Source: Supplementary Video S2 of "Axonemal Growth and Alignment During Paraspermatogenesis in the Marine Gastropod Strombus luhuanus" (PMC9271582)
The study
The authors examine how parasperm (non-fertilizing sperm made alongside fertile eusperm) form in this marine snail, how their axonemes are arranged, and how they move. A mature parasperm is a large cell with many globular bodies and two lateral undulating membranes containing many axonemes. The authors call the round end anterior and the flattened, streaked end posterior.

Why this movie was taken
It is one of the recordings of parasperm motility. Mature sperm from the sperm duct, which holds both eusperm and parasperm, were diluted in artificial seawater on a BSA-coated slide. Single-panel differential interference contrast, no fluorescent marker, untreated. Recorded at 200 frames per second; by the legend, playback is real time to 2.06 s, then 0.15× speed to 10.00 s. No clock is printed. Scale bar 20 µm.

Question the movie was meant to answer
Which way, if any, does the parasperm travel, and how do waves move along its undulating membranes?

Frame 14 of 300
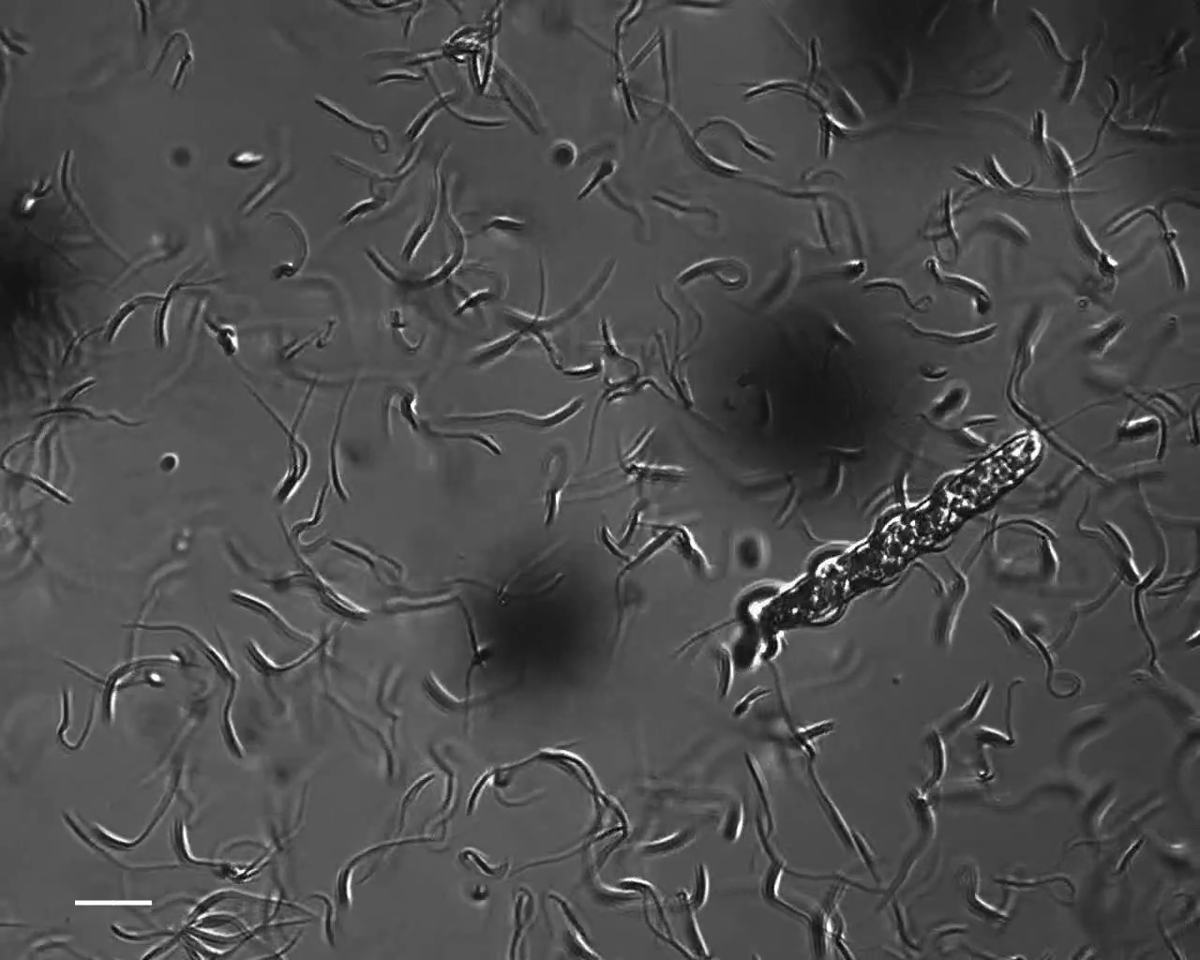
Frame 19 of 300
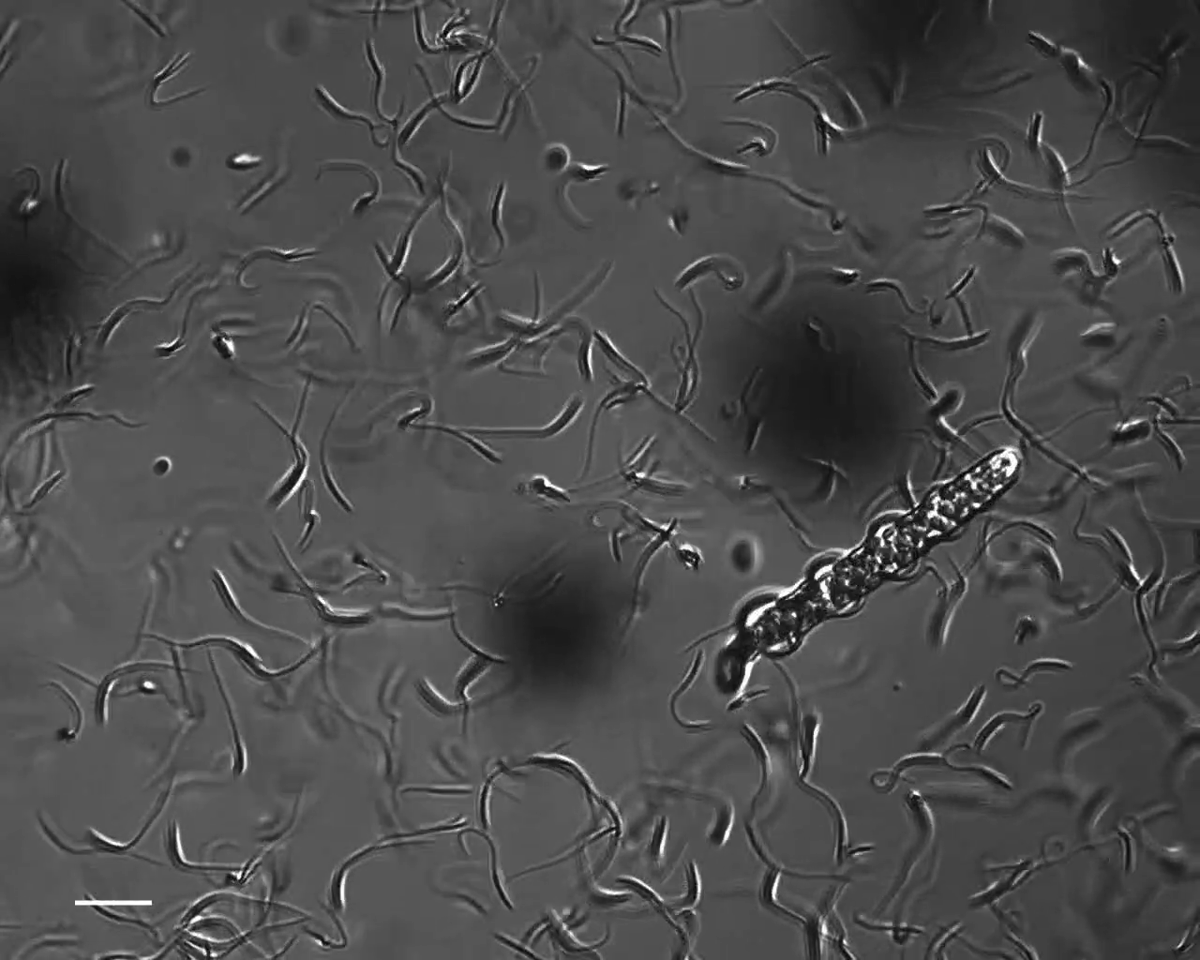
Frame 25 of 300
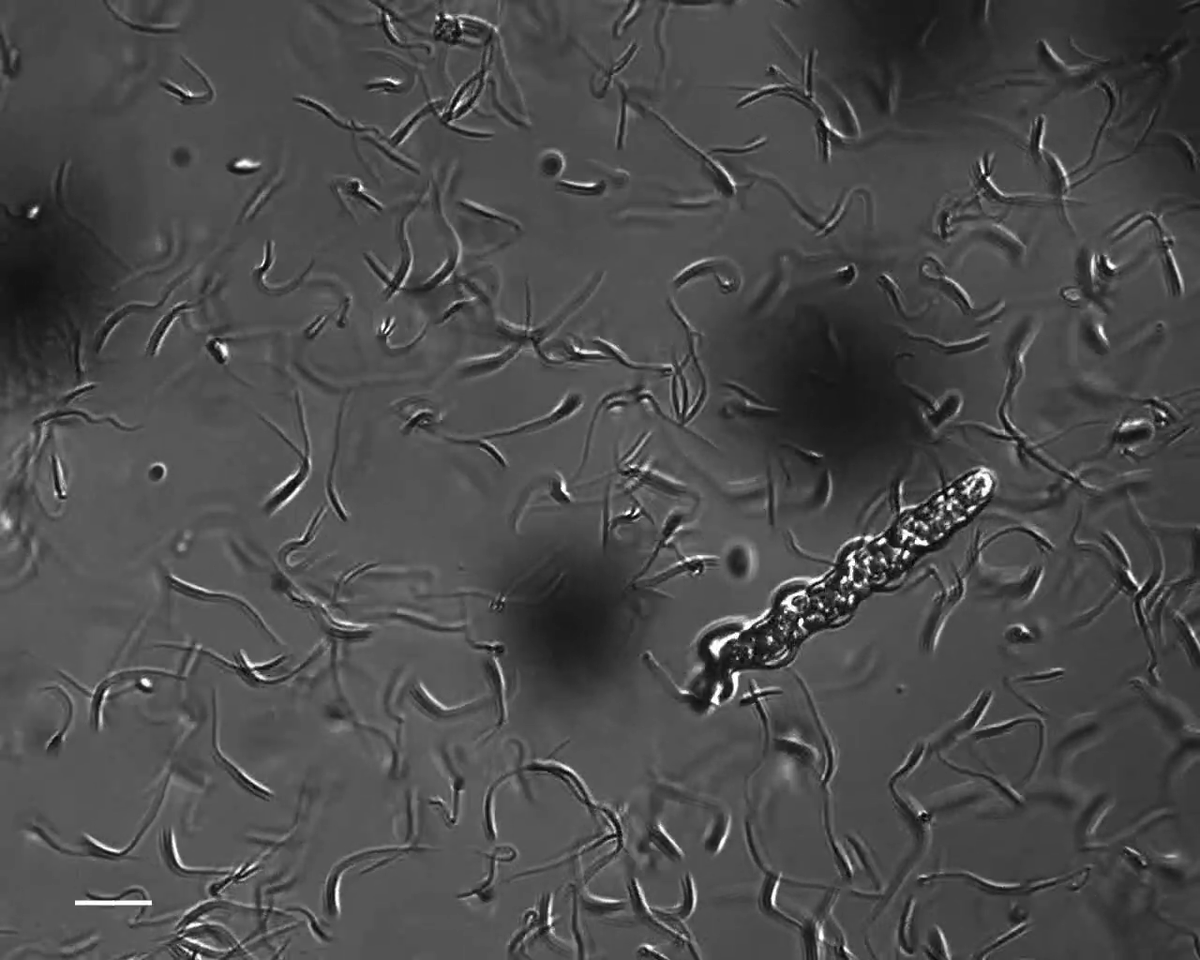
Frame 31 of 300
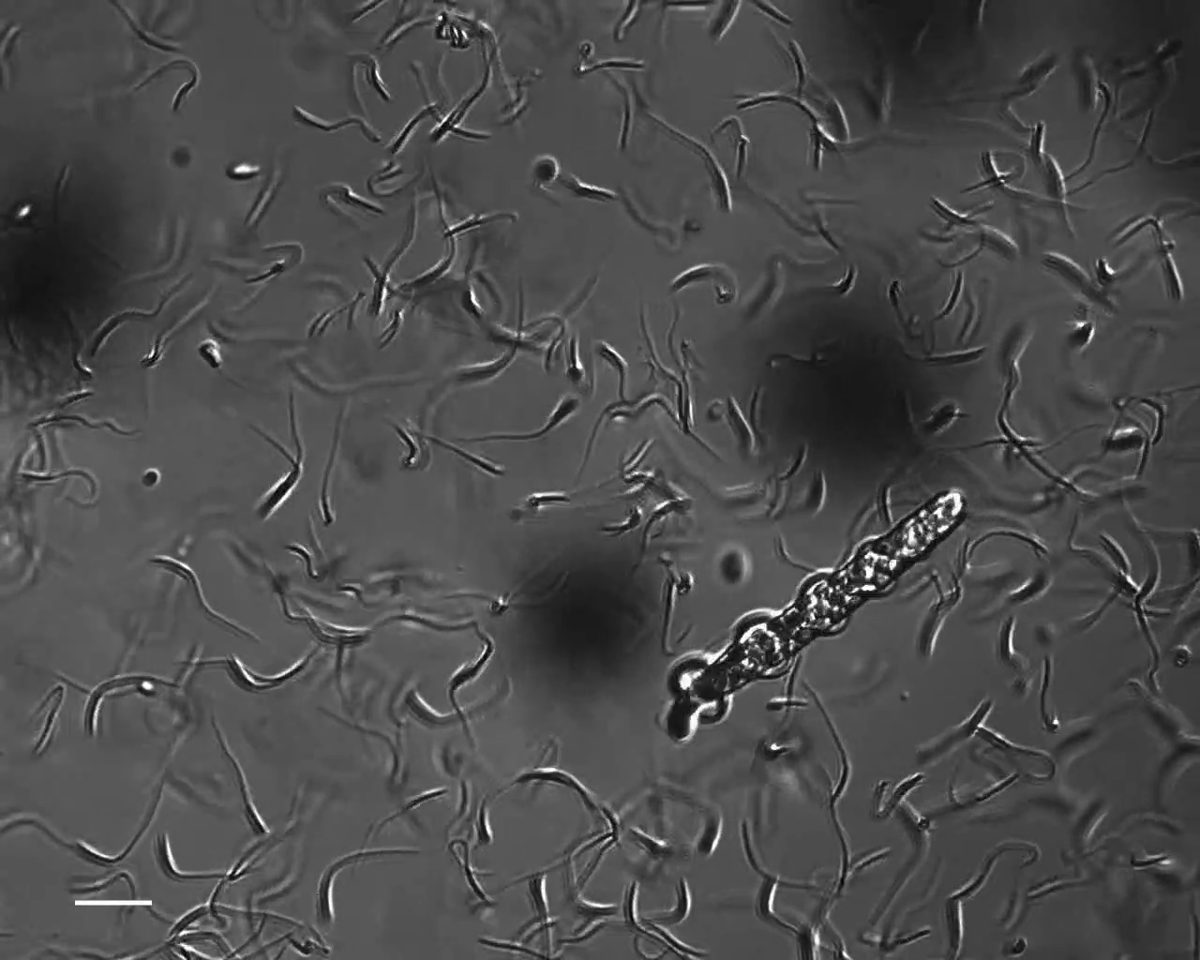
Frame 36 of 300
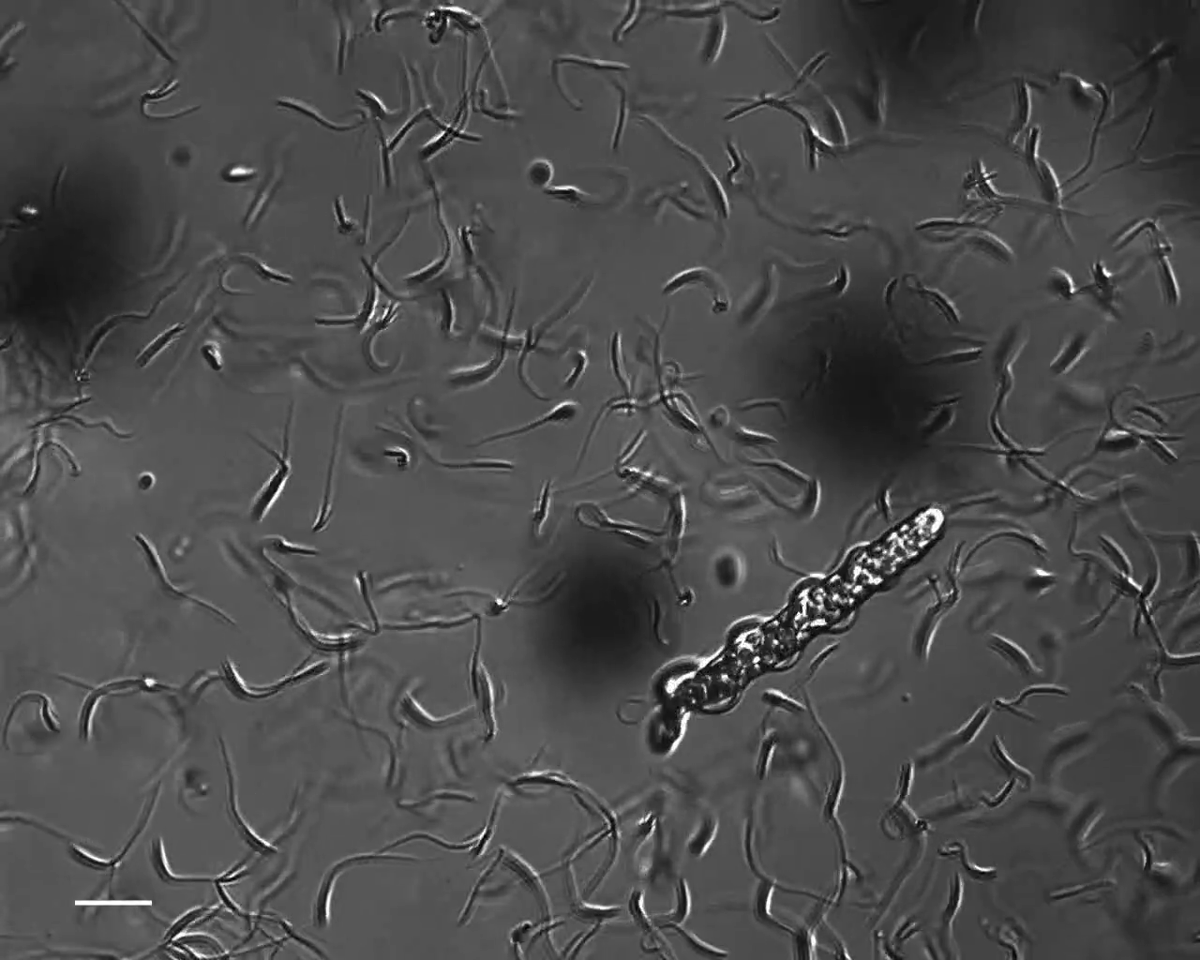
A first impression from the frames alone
The two membranes of one parasperm beat at slightly different rates and slip through each other's phase. Seen: in the real-time section, shapes recur about every third frame, but bulges on the large-shoulder flank return slightly nearer the leading tip while those on the other flank return nearer the blunt end. In the replay, paired lobes begin nearly level and one flank gains on the other. With a beat near 20 Hz and backward waves, this puts one membrane just below 20 Hz and the other just above (about 19 and 21 Hz in the earlier summary). Established: closely spaced flagella in fluid often synchronise. Inference: although many axonemes within a membrane stay in step, coupling across the globule-filled trunk is too weak to lock the two membranes, so this one cell may contain two independent oscillators. The background does not mention this.

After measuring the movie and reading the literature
One sperm's two fins keep different time
In one swimming helper sperm of a marine snail, the wavy membrane on one side beats about 19 times a second and the one on the other side about 21.5 times, so during the 1.2-second clip they drift out of step.

The parasperm of this conch carries an undulating membrane along each side of its trunk. The first reader suspected from stills that the two beat at slightly different rates. For this cell the pixels confirm it; among the four cells measured it is clear in this one only.

What cannot be tested comes first. No membrane was stopped, load was not varied, the clip is 1.2 s long, and the real-time and replay sections are the same event. The cause of the mismatch, and how often it occurs, are therefore open.

The replay holds native 200 fps frames, about ten per beat. After straightening and registration, kymographs show posterior-to-anterior waves on both flanks. The large-shoulder flank runs at 19.05-19.08 Hz along its length, the other at 21.45-21.60 Hz. Crest counts are 22 against 25. Phase between flanks slides about two and a half cycles while phase within each flank stays bounded. Roll, focus or registration cannot add three crests to one side. Against this, the lower flank is the noisier signal: one of eight blocks reads 20.27 Hz and part of its power lies at 19 Hz, probably leaked body sway. That forbids reading slips or coupling strength from ripples in the phase curve, but leaves the drift intact.

The other movies give mixed support. In Video 1, with slow waves in the opposite direction, one cell shows 1.72 and 2.58 Hz by spectra and phase, though crest counts vary with column; its neighbour has peaks of 2.76-2.79 Hz on both flanks, with inconsistent phase. Video 3 is unresolved.

The best explanation is that each membrane keeps its own rhythm and that coupling is weaker than the mismatch. The unlocked state is seen; two generators and weak coupling are inferred. Unequal drag could set the mismatch, and a usual lock could have lapsed. The first reader placed coupling in the trunk; micrographs add that both axoneme arrays join at the posterior streak, where these waves begin. A posterior pacemaker driving both sides one-to-one is excluded for this cell in this clip only.

The paper reports direction and speed and numbers waves on one flank; I found no comparison of sides, and Table S1 was not available. Drifting or unequal flagella in one cell are known from Chlamydomonas and zoospores, so this is a new case of a known kind. Phase-tracking both flanks in the authors' 46 recorded cells would show how common it is.

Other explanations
1. Body roll, focus or tracking error. Against: bounded motion cannot add three crests to one flank; within-flank phases stay bounded. For: leakage at 19 Hz exists. Likelihood 0.02.
2. Aliasing or splicing. Against: about 10 samples per beat, one join only, at frames 66/67. Under 0.01.
3. Unequal load from glass or eusperm setting the mismatch. For: eusperm touch both flanks. Against: rate stays near constant as contacts change. Not testable here; likelihood 0.35. It would explain the mismatch, not remove the unlocked state.
4. A temporary loss of a usual lock. Against: no return to constant phase in 1.05 s. Longer locked epochs outside the clip cannot be excluded. Likelihood 0.2.
5. 3:2 locking. Only Video 1 cell B (ratio 1.50, 3:2 phase within about half a cycle, about nine slow beats); not claimed. The main ratio is 1.126.
6. Side-to-side Ca2+ difference. Ca2+ promotes backward waves in this species; a difference between sides is untested.

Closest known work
Nearest for the phenomenon: PMC3973360 (passages opened). Chlamydomonas cis and trans flagella differ in intrinsic rate, usually lock, and show slips and longer drifts. Same: two motile organelles of one cell losing 1:1 phase. Differs: single axonemes, normally locked.
PMC9068220 (passages opened): zoospore flagella at about 70 and 120 Hz. Same: unequal rates in one cell. Differs: two structurally different flagella.
PMC9271582 (opened): source; sides not compared.
PMC13657279 (passages opened): same species, ion control of wave direction; no left-right rate or synchrony found in what was read.
PMC7616080, PMC11098555, PMC4113993: abstracts only; locking and synchrony in algae.
Left as new: the case itself, two similar multi-axoneme membranes of one parasperm at different rates. Older closed literature was not checked.

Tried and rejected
Reading slips, plateaus or a coupling strength from the main phase curve: rejected for 19 Hz leakage. 3:2 locking in Video 1 cell B: too short, and crest counts disagree between columns; extra spectral peaks at 2.87, 3.6 and 5.4 Hz (upper) and 1.31, 1.71 and 5.2 Hz (lower). 1:1 locking in Video 1 cell A: lower-flank mode holds about a third of the variance in two column choices, with extra peaks at 0.86, 3.84 and 5.57 Hz on the lower flank and 1.68 and 2.27 Hz on the upper. Video 3: counts scatter from 16 to 24 Hz by column. The third, swimming cell of Video 1 and one cut off by the frame edge were not measured.

